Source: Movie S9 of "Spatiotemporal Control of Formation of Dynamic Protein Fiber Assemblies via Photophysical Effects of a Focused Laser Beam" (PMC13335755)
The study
The authors focus a continuous near-infrared laser (1064 nm) at an air/solution interface of a cell-free solution of purified porcine brain tubulin, in some experiments with the motor protein kinesin and its fuel ATP, and film what happens during and after irradiation.

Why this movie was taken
It is the with-ATP condition of a pair with and without ATP. The solution holds unlabelled tubulin (20 µM), GFP-fused kinesin-1 fragment (K560-GFP, 8.4 nM), GTP and ATP (1 mM each), sandwiched between two coverslips about 100 µm apart. The laser (about 0.8 W) is focused on the side surface of the solution. Single panel, confocal fluorescence, greyscale: signal is GFP-kinesin; tubulin itself is not labelled. The dark left side is probably air and the faintly noisy right side solution, but this is not labelled. Laser on at t = 0 s, off at t = 100 s; filming continued for over 1200 s afterwards. No clock or scale bar is visible in the supplied frames; frame interval not stated.

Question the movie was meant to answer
With kinesin and ATP present, what happens to the GFP-kinesin signal at and around the irradiated site, during irradiation and after the laser is switched off?

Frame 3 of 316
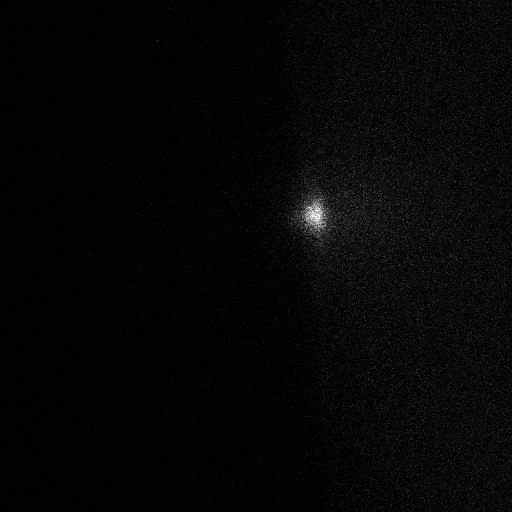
The system is a cell-free mix of tubulin, GTP, ATP and a very dilute kinesin-1 motor. Tubulin dimers carrying GTP can assemble into microtubules, but nucleation is the slow step and depends steeply on tubulin concentration and temperature. K560 is known from other work to be a truncated dimer that lacks the autoinhibitory tail; it steps along microtubules toward their plus ends by hydrolysing ATP, then detaches, whereas without nucleotide it binds tightly. The experiment asks whether a laser at the air/solution edge can gather these proteins locally, and whether ATP-fuelled motors then stay, move or disperse once it is off. Water absorbs 1064 nm light, so heating and interfacial flow probably accompany any optical force.

GFP-kinesin begins to gather abruptly. In frames 1 and 2 the solution gives only the faint, even signal expected of nanomolar free motor, with nothing special at its edge; by frame 3 one compact patch sits on the edge, with a weaker halo reaching into the liquid. The laser has therefore probably just taken effect, since diffusion alone would not build such a patch. The motors may be bound to newly concentrated tubulin or microtubules, or simply swept in or aggregated; light excited by the laser itself could also contribute. No filaments are resolved, and unlabelled tubulin cannot be seen directly.

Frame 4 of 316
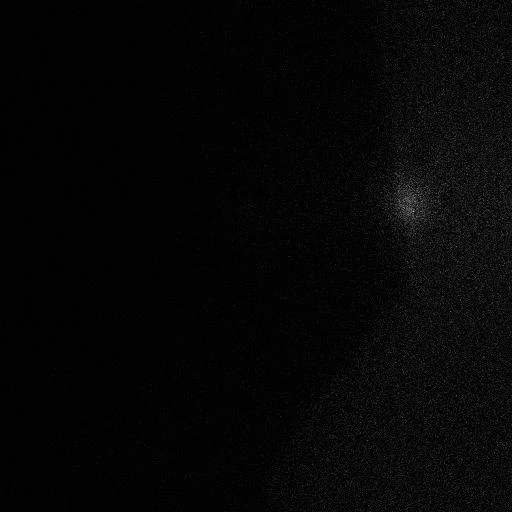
The concentrated GFP-kinesin stays at the liquid's edge but is now less tightly gathered: the patch is much fainter at its core, softer in outline, and has lost the halo that reached into the solution. The edge itself has changed shape, with the solution drawn back around the patch and extending further into the air side below it, and the patch sits at its new position. This is more than a simple shift of the view, although the stage or laser focus may also have been moved. Local heating probably drives evaporation and surface-tension flow that reshape the meniscus.

The motors could be adsorbed to the interface and carried with it, or a new patch could have gathered where the laser now meets the liquid. The dimming could mean that motors were diluted by flow, released into solution or moved out of focus. One step this abrupt is no evidence of ATP-driven walking, and no filaments are resolved.

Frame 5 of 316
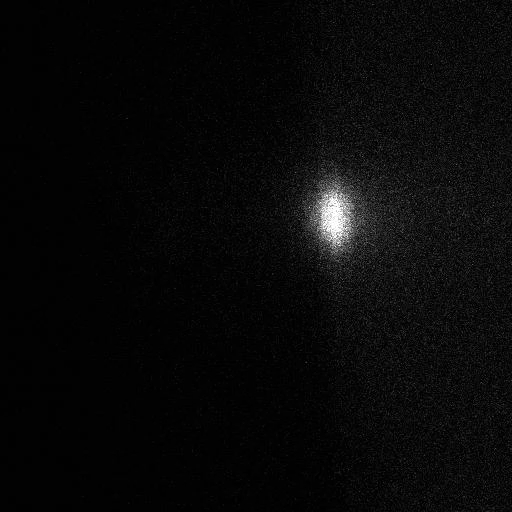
GFP-kinesin is again strongly concentrated at the solution's edge: the patch is far brighter than a frame ago, its core is near saturation, and the halo reaching into the liquid has returned. The dimming in the previous frame was therefore temporary, which makes lasting release of motors into the solution unlikely as its cause.

The patch has lengthened along the edge, and the edge itself has straightened, advancing toward the air at the patch and retreating below it. In each frame the patch lies on the liquid boundary, so whatever holds the motors probably acts at the interface, although stage or laser repositioning could contribute to the shift. Interfacial flow may be sweeping protein along the meniscus, perhaps with tubulin that gives the motors something to bind. Alternatively, motors already gathered may have come back into focus, or laser-excited light may vary with its alignment to the edge. The surrounding solution is not visibly depleted, and no filaments or directed motor movement are resolved.

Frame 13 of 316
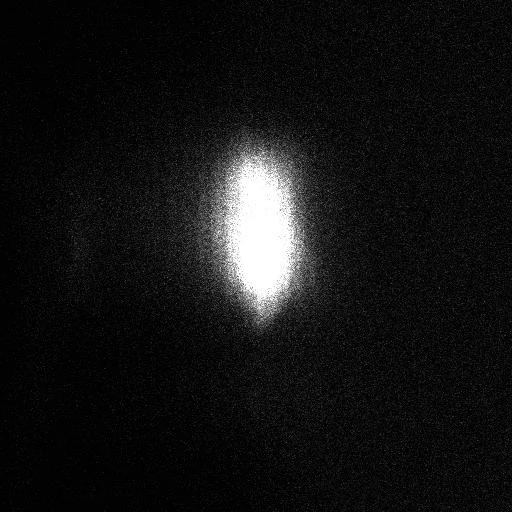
The laser-held site is now accumulating GFP-kinesin steadily. Between frames 5 and 6 the patch shifts abruptly toward the air, then stays nearly fixed while growing, quickly at first and more slowly later, to more than twice its length and about twice its width. Sustained growth in one place favours real capture of protein over the focus or alignment changes I considered earlier.

At 8.4 nM, so much motor must be drawn from a large volume, probably by laser-driven flow as well as diffusion. Concentrated tubulin, or microtubules assembled from it, could then retain the motors: with ATP each K560 should detach often, but dense binding sites would allow rapid rebinding. Heat-induced aggregation would also retain them.

The growth runs mostly along the liquid's edge, ending in a taper, so flow or the interface may shape the deposit. The core is saturated, which hides its internal structure and further enrichment; the faint glow on the air side could be scattered light. No filaments or motor walking are resolved.

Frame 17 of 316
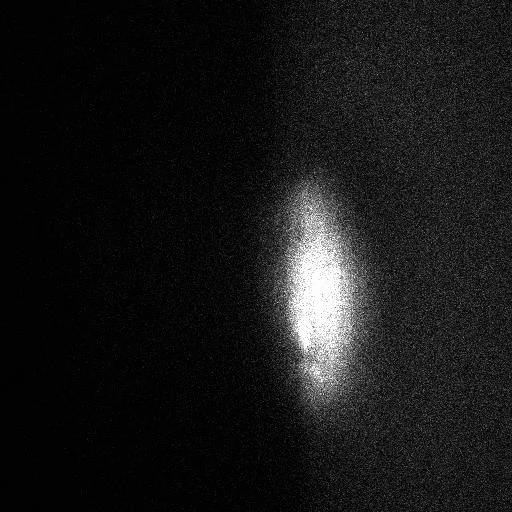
The GFP-kinesin deposit survives an abrupt disturbance as one coherent body. It holds through frame 14 while sliding along the liquid's edge, drops sharply in brightness at frame 15, stays dim in frame 16, then partly recovers at frame 17, now displaced toward the solution. Because it recovers, wholesale dissolution of the deposit is unlikely.

The bulk solution brightens as the deposit dims, which could mean some motors were released. However, this rise reaches far into the liquid within one frame, faster than diffusion would probably carry them, and the edge changes shape too. Meniscus flow or a shift in the focal plane is more likely; the laser's state cannot be read from this.

With less saturation, the deposit looks uneven: a dense core, weaker ends, and a bright streak with a notch on its air-facing side. Motors therefore probably sit in a cohesive tubulin-rich or aggregated material, denser or folded in places. It is also somewhat longer, perhaps stretched by flow. No filaments or motor walking are resolved.

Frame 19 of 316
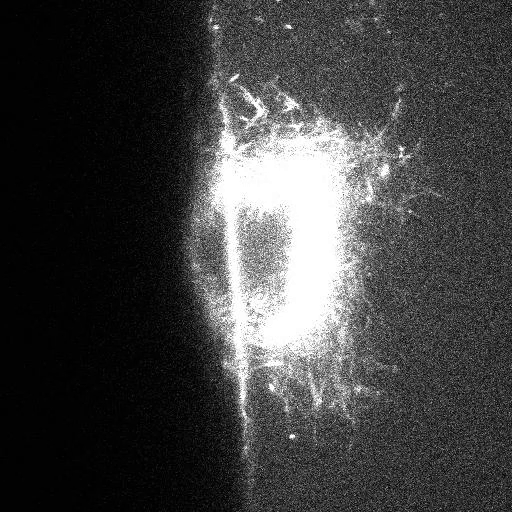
GFP-kinesin now marks filaments for the first time. Thin, bent and partly branching strands fringe the deposit and reach into the surrounding liquid, which fits motors decorating microtubules, probably bundled, assembled from laser-concentrated tubulin. Since ATP lets each motor detach, labelling this bright suggests repeated rebinding to dense sites. Fibrous aggregates remain possible because tubulin is unlabelled.

The deposit first reappears as a saturated band set back from the edge, with a few specks beyond it. One frame later, a broad arm joins it to the edge, enclosing a weaker interior, and strands surround it. Motors also line the boundary, more strongly in the second frame, perhaps adsorbed there or trapped at a contact line.

Such sudden sharpness points to a new focal plane, perhaps nearer a coverslip, so neither filament growth nor outward transport is established. My earlier inference that the interface holds all the motors now looks too simple, because most lie inside the liquid in this plane.

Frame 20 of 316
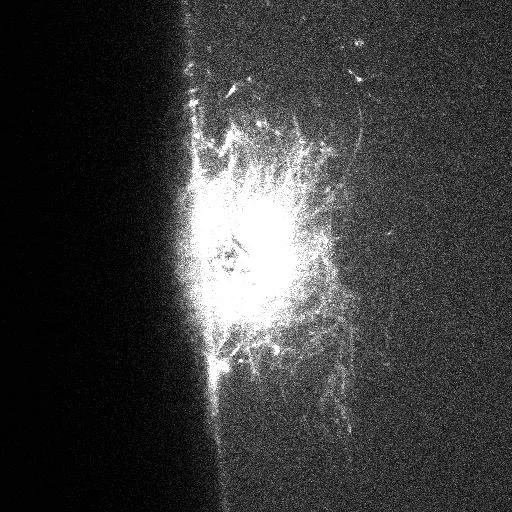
The GFP-kinesin deposit now appears as a compact, nearly filled body against the liquid's edge, replacing the ring-like arms and weak interior of the previous frame. Only small dark gaps and a straight slit remain inside, so the material is probably porous or bundled rather than a uniform fluid. The saturated region is also shorter along the edge, with dimmer fibrous material beyond it.

Motors decorate fine strands projecting from this core, many near its upper end roughly parallel, and long thin arcs farther into the solution. This strengthens the case for bundled microtubules, although tubulin remains unseen.

A new focal plane through a three-dimensional deposit is the best explanation for this single step, because the edge shifts toward the air and nearly all visible strands change at once, inside the deposit and out. Flow or motor-driven contraction would have had to close the whole interior within one frame and cannot be read from it. Contraction would also probably need motors to cluster, since dimeric K560 has no dedicated second microtubule-binding site. Directed kinesin transport is still not shown.

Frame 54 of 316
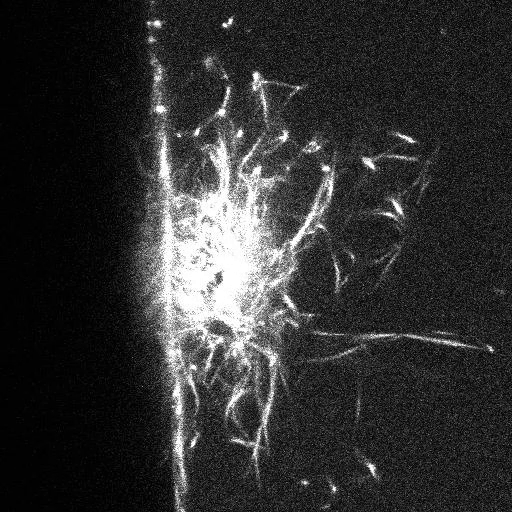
The deposit is now opening into an active-looking, roughly radial network, with GFP-kinesin marking long bundles that spread into the solution. The weak interior is back within one frame, so the filled core of frame 20 was a passing view and not contraction; short bundles then project into the interior and partly fill it. The fringe reaches progressively farther out. Below the core, one outlying bundle appears curved, then straighter and longer; elsewhere bundles bend, split or lie apparently detached. This supports microtubule bundles over amorphous aggregate.

ATP-fuelled K560 could slide or bend bundles if clustered, as streptavidin-linked kinesin-1 does elsewhere (PMC9730755), or propel them if stuck to glass; microtubule growth and residual flow are alternatives. Bright spots at several bundle ends could be motors collecting at plus ends, but bundle polarity is unknown. The bulk dims by about a third, almost all by frame 33, and then holds nearly steady, which fits motor binding or fading of the laser's disturbance better than continuous bleaching; focus may contribute.

If frames are evenly spaced, the laser probably switched off near frame 25, so most of this spreading would not require continued irradiation. A companion recording, probably the no-ATP partner though not labelled as such, forms a dome of fine filaments that stays compact over the same frames, so the spreading probably depends on ATP.

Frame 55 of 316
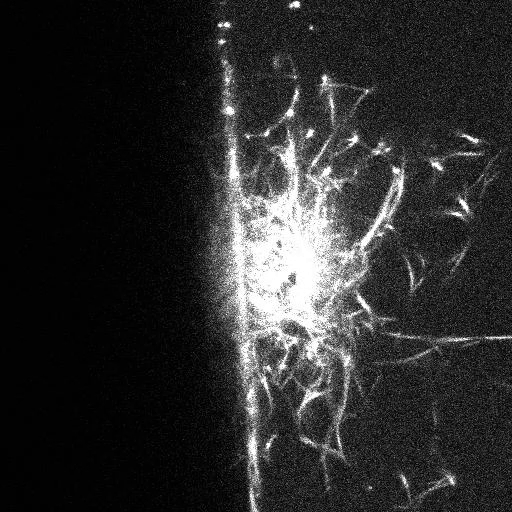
The network as a whole holds together while individual bundles rearrange. The solution edge, the cavities in the core and most of the GFP-kinesin bundles shift together by nearly the same distance, so this is a repositioned view, probably the stage, and not meniscus flow or motor transport. The long outlying bundle now runs out of view, so its far end can no longer be followed.

Against that fixed framework, several bundles change. Below the core, a bundle that ran on as one strand now has its upper part swung away from its lower piece, with a longer cross-strand bridging them. Above the core, a broken strand now looks continuous and straighter. Farther out, an arc has lost its upper part, and near the bottom a bright-ended fragment has moved and gained a visible strand.

Such local, differently directed changes argue against uniform flow. Motor-driven sliding or bending by clustered or glass-bound K560 could produce them, as could thermal drift or strands moving through the focal plane. The core shows no clear gain or loss of motor.

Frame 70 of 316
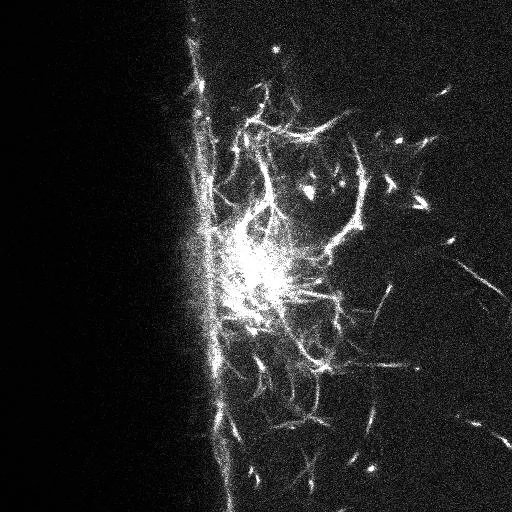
The GFP-kinesin network is coarsening: its loose mesh is giving way to fewer, thicker bundles that meet at junctions. In the large arm, parallel strands merge by frame 60, and the arm later bends sharply while staying continuous. Above the core, fine strands gather into a bright stalk with a forked base, and an oblique strand swings down to join its top. Around the core the fringe thins into discrete spokes, and the bright core shrinks gradually, losing about a third of its area by frame 67, then more abruptly at frame 70.

Such merging fits microtubules being zipped together, perhaps by clustered K560 pulling on neighbouring filaments, with free ends sliding or swinging. Passive bundling, disassembly of weakly bundled microtubules and bleaching could contribute. The last step is probably exaggerated by focus, since part of the liquid's edge blurs in the same frame. The whole network also creeps toward the air with the edge, which is not motor transport. The gradual shrinkage makes local contraction plausible, although many outer fragments remain scattered rather than drawn inward.

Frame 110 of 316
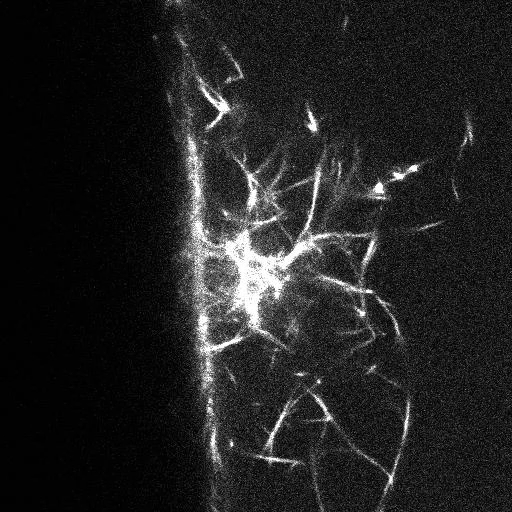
The GFP-kinesin network reorganises from a dense brush into a sparse, branched scaffold. Until frame 83 the core stays broad and fringed with fine strands. Over the next seven frames or so the fringe thins step by step, leaving a compact knot with thick arms by frame 90. It keeps this form through frame 110, with gaps now separating it from the liquid's edge except for a few tethers. The gradual course and persistence argue against a momentary focus flicker, although a slow focal drift could produce or exaggerate the thinning.

The large arm on the core's liquid side first loses its upper part, then becomes a thick strut, and a separate bundle joins it to form a junction. Farther out, long arcs appear and link rather than being drawn inward, so global contraction is unlikely. Local zippering and sliding by clustered or glass-bound K560 would fit, as would passive bundling, or microtubule loss from the core with growth outside it. Bundles remain labelled probably long after the laser went off, so motors are still binding; individual steps remain unresolved.

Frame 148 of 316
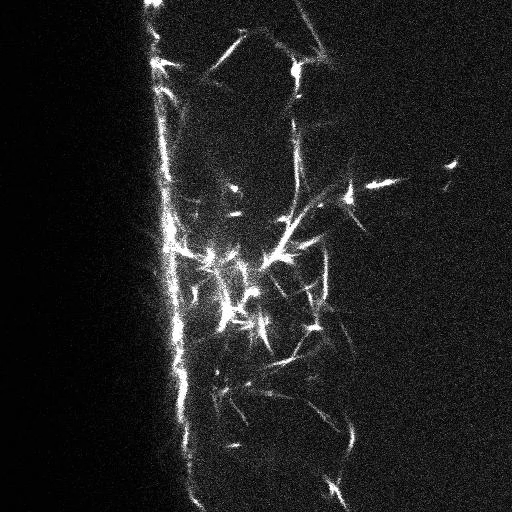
The dense GFP-kinesin core fades from view while peripheral bundles extend and link. The core first loosens into a porous mesh, then appears separated from the thick arm on its liquid side, leaving several short, splayed bundles by frame 148. The strand tying its lower end to the liquid's edge also fades. Above it, the arm joins a bright fragment that has moved away from the core, forming a long strut that connects to further strands.

A slow drift of the focal plane probably accounts for much of the core's loss, because the upper part of the liquid's edge sharpens steadily over the same frames as the fine strands vanish. Disassembly of the core is therefore not established, although motors sliding microtubules apart, or depolymerisation, could also thin it. The strut is more telling: its pieces move and join over many frames, which fits local sliding or zippering, though dimeric K560 would probably have to cluster to do so.

The bright outer pair mostly moves with the boundary as it shifts toward the air, so that motion is not motor transport. The surviving bundles stay well labelled, so motor-binding sites persist.

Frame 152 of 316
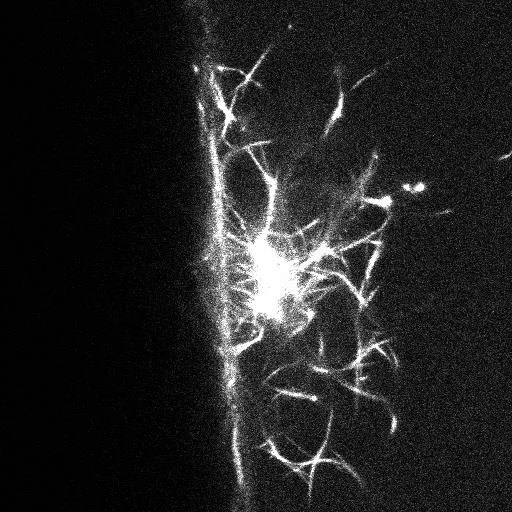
The GFP-kinesin core is still present as a dense, radially fringed mass. At first the whole view simply moves, edge and network together, as a stage reposition would. Then the lost tether to the liquid's edge reappears and the core fills, mostly between frames 151 and 152, when it becomes saturated with many fine bundles radiating from it. Meanwhile the long upper strut fades piecemeal and other strands appear in place, without visibly travelling inward. In the last step the edge also moves toward the solution by more than the network does and blurs along its upper part. This favours a focal plane moving through a three-dimensional network over sudden contraction or motor recruitment.

The apparent emptying of the core by frame 148 is therefore best read as a change of depth, and the thinning by frame 90 may partly be so too. What survives is an aster-like assembly whose core retains motors, probably long after irradiation. Microtubules growing outward from a tubulin-rich core could produce it, as could clustered motors sorting bundles; bundle polarity, which would help separate these, remains unknown.

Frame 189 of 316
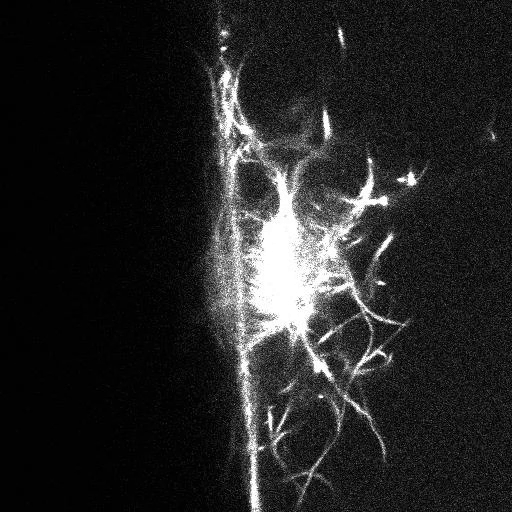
The GFP-kinesin core persists and swells into a longer, wider mass until about frame 177, then changes little until an abrupt rearrangement between frames 187 and 189. It still has a fringe of fine spokes, so dense binding sites continue to hold motors despite ATP-driven turnover. Microtubule growth or motor recruitment could enlarge it, but outer bundles are not visibly hauled in. The edge advances toward the core while a bright-ended bundle on the liquid side barely moves, so a stage shift cannot explain this; the plane may be crossing a sloping meniscus and the core's thicker middle.

Below the core, a faint strand gradually appears from about frame 171 and becomes a bright arm joining a node that branches into long bundles. This may be elongation, zippering or a strand entering focus. At the last step, the upper stalk thickens and forks while the long upper spokes joining the core to the outer strut disappear; shorter ones lower down remain. So many simultaneous substitutions favour depth change over coordinated motor action.

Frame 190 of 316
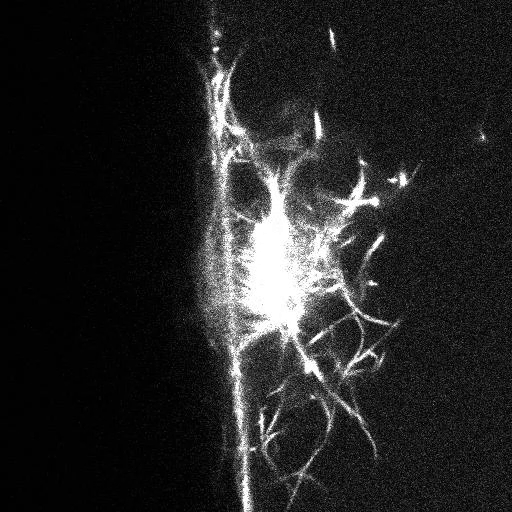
The GFP-kinesin network keeps its architecture over this step. The liquid's edge, core, branching arms and even isolated bundles deep in the solution shift together toward the air by nearly the same distance, which points to a stage or view shift rather than motor transport or flow. The arrangement that appeared by frame 189 therefore lasts at least one more frame, though this does not separate true remodelling from a lasting change of focal plane.

Only fine details differ: the small loop at the end of one outer bundle now looks open, and a thin strand beside the core's liquid-side fringe is easier to see. Thermal bending, motor-driven sliding or slight focal drift could explain these.

The core stays saturated, with its small weak spot unchanged, so binding sites still hold motors and no net gain or loss can be read. Several spokes still join the core to the outer strand in both frames.

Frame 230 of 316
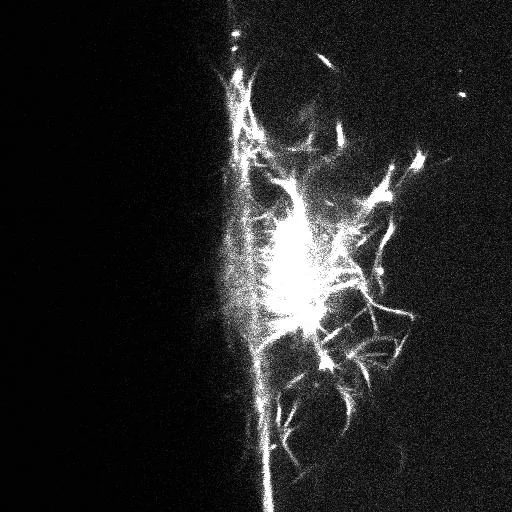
The GFP-kinesin network remodels selectively and gradually around a stable core. Once the shift shared by the edge and core is discounted, outer bundles still move differently from one another. The liquid-side junction thickens as its splayed strands gather. A bright fragment slides away beside it, with a thin thread between them. Lower down, a strand brightens, takes in a neighbouring bright spot and reaches toward the same junction. This fits zippering and sliding by clustered or glass-bound motors.

Below the core, the long outward bundle fades by frame 217, and the neighbouring arc loses its far end while its upper part thickens. Probable causes are microtubule shortening, retraction or a tilted drift in focus; the core and other bundles stay sharp, so a uniform focus change is unlikely.

Detached fragments near the top also drift and rotate, one back toward the core and others away from the lower network, perhaps in slow circulating flow. The core's weak spot fills, so it shows no sign of losing motors, although saturation hides any modest change. There is no global contraction.

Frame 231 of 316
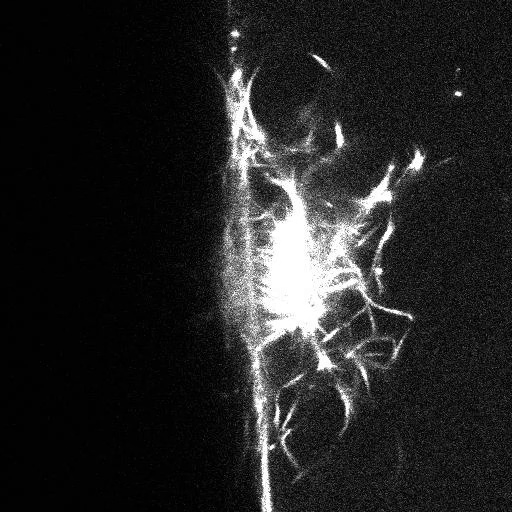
The GFP-kinesin network is nearly unchanged over this step: the core stays saturated, and the branching arms, junctions and enclosed loops keep their connections while edge and network shift together very slightly. Rearrangement between attached bundles is therefore slow compared with one frame, and binding sites still retain motors despite the turnover that ATP should allow.

The clearest independent movement is in the detached pieces. The short bundle above the core moves toward the liquid's edge by more than the shared shift, and the bright speck far out in the solution goes the same way by about as much, while anchored bundles barely move. Slow flow carrying untethered material fits this better than contraction of the network, although gliding on glass-bound kinesin could also move a loose bundle. A faint arc far below the core becomes easier to follow, probably as it drifts into the focal plane; one frame cannot establish growth.

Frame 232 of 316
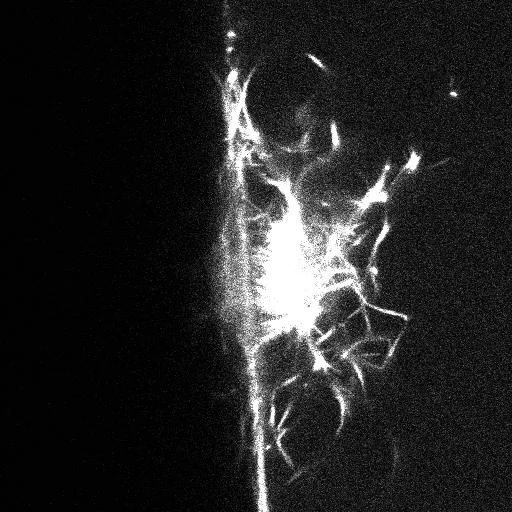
The GFP-kinesin network holds its architecture over this step. The liquid's edge, saturated core, branching arms and detached bundles all shift together toward the air by nearly the same distance, which points to a stage or view shift, not to contraction or motor transport.

The short bundle above the core and the far speck now show no clear movement beyond that shared shift. The steady flow or gliding I favoured at frame 231 therefore gains no support here, although slow or intermittent motion remains possible.

Only fine strands differ. A thin curved strand running from the core's upper stalk toward the bright bundle above it is easier to follow, while the oblique strands between the core and the upper liquid-side junction look shorter at their outer ends. Slight focal drift or thermal bending could cause both, so neither establishes microtubule growth or loss. The surviving connections show that the binding sites still retain motors despite ATP-driven turnover.

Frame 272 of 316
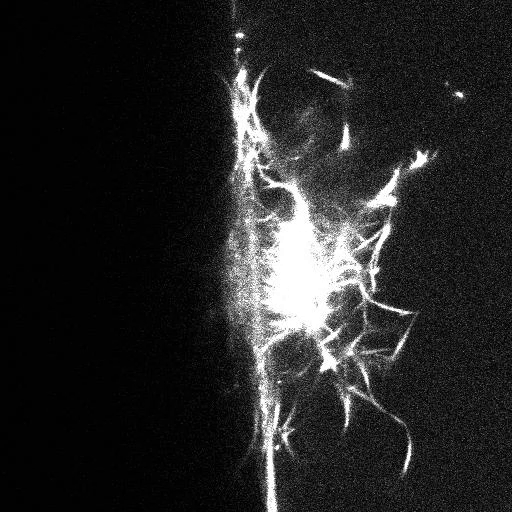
The GFP-kinesin network keeps rewiring its outer bundles around a still-saturated core. Below the core, the faint far arc brightens where it lies from frame 239, and by about frame 252 a strand joins it to the node nearer the core. The neighbouring arc loses its lower reach between about frames 250 and 260, while the loose strands closer to the edge reduce to a small star. Because these losses come together, neighbouring pieces probably left the focal plane, so shortening is not established. The brightening arc could reflect growth with motor binding, or a strand tilting into focus; it brightens without a steadily travelling tip, so extension from the node is not established either.

The core's upper stalk becomes a curved arm linked to the edge network by frame 252 and stays so, while an oblique strand now bridges toward the outer strut. The uppermost detached bundle lengthens gradually, perhaps by sliding, growth or rotation into the plane. Anchored pieces are not hauled inward, so local remodelling still fits better than global contraction, and bound motors persist.

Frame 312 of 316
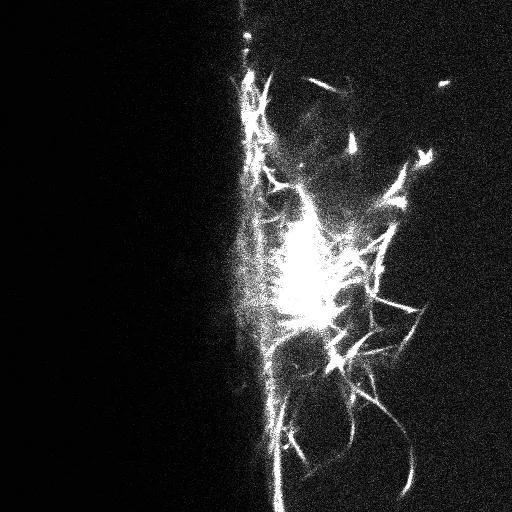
The GFP-kinesin network mostly keeps its anchored framework, with slow changes until an abrupt substitution between frames 299 and 305 that persists to frame 312. At that step the arc below the core regains a long lower reach, continuing into a faint strand toward the edge. The small star there becomes an oblique rod, and the core's upper stalk narrows where it meets the edge-linked arm. So many simultaneous changes favour a new focal depth over rapid growth or contraction, with the arc's lower part returning to the plane.

Slower motion is more informative. The far arc's tip creeps steadily away from the core, consistent with elongation, sliding or unbending, while the uppermost detached bundle and far speck drift toward the liquid's edge relative to anchored bundles. Slow flow or gliding on glass-bound kinesin could move them. The core remains saturated, so abundant binding sites still retain motors without global contraction or dispersal.

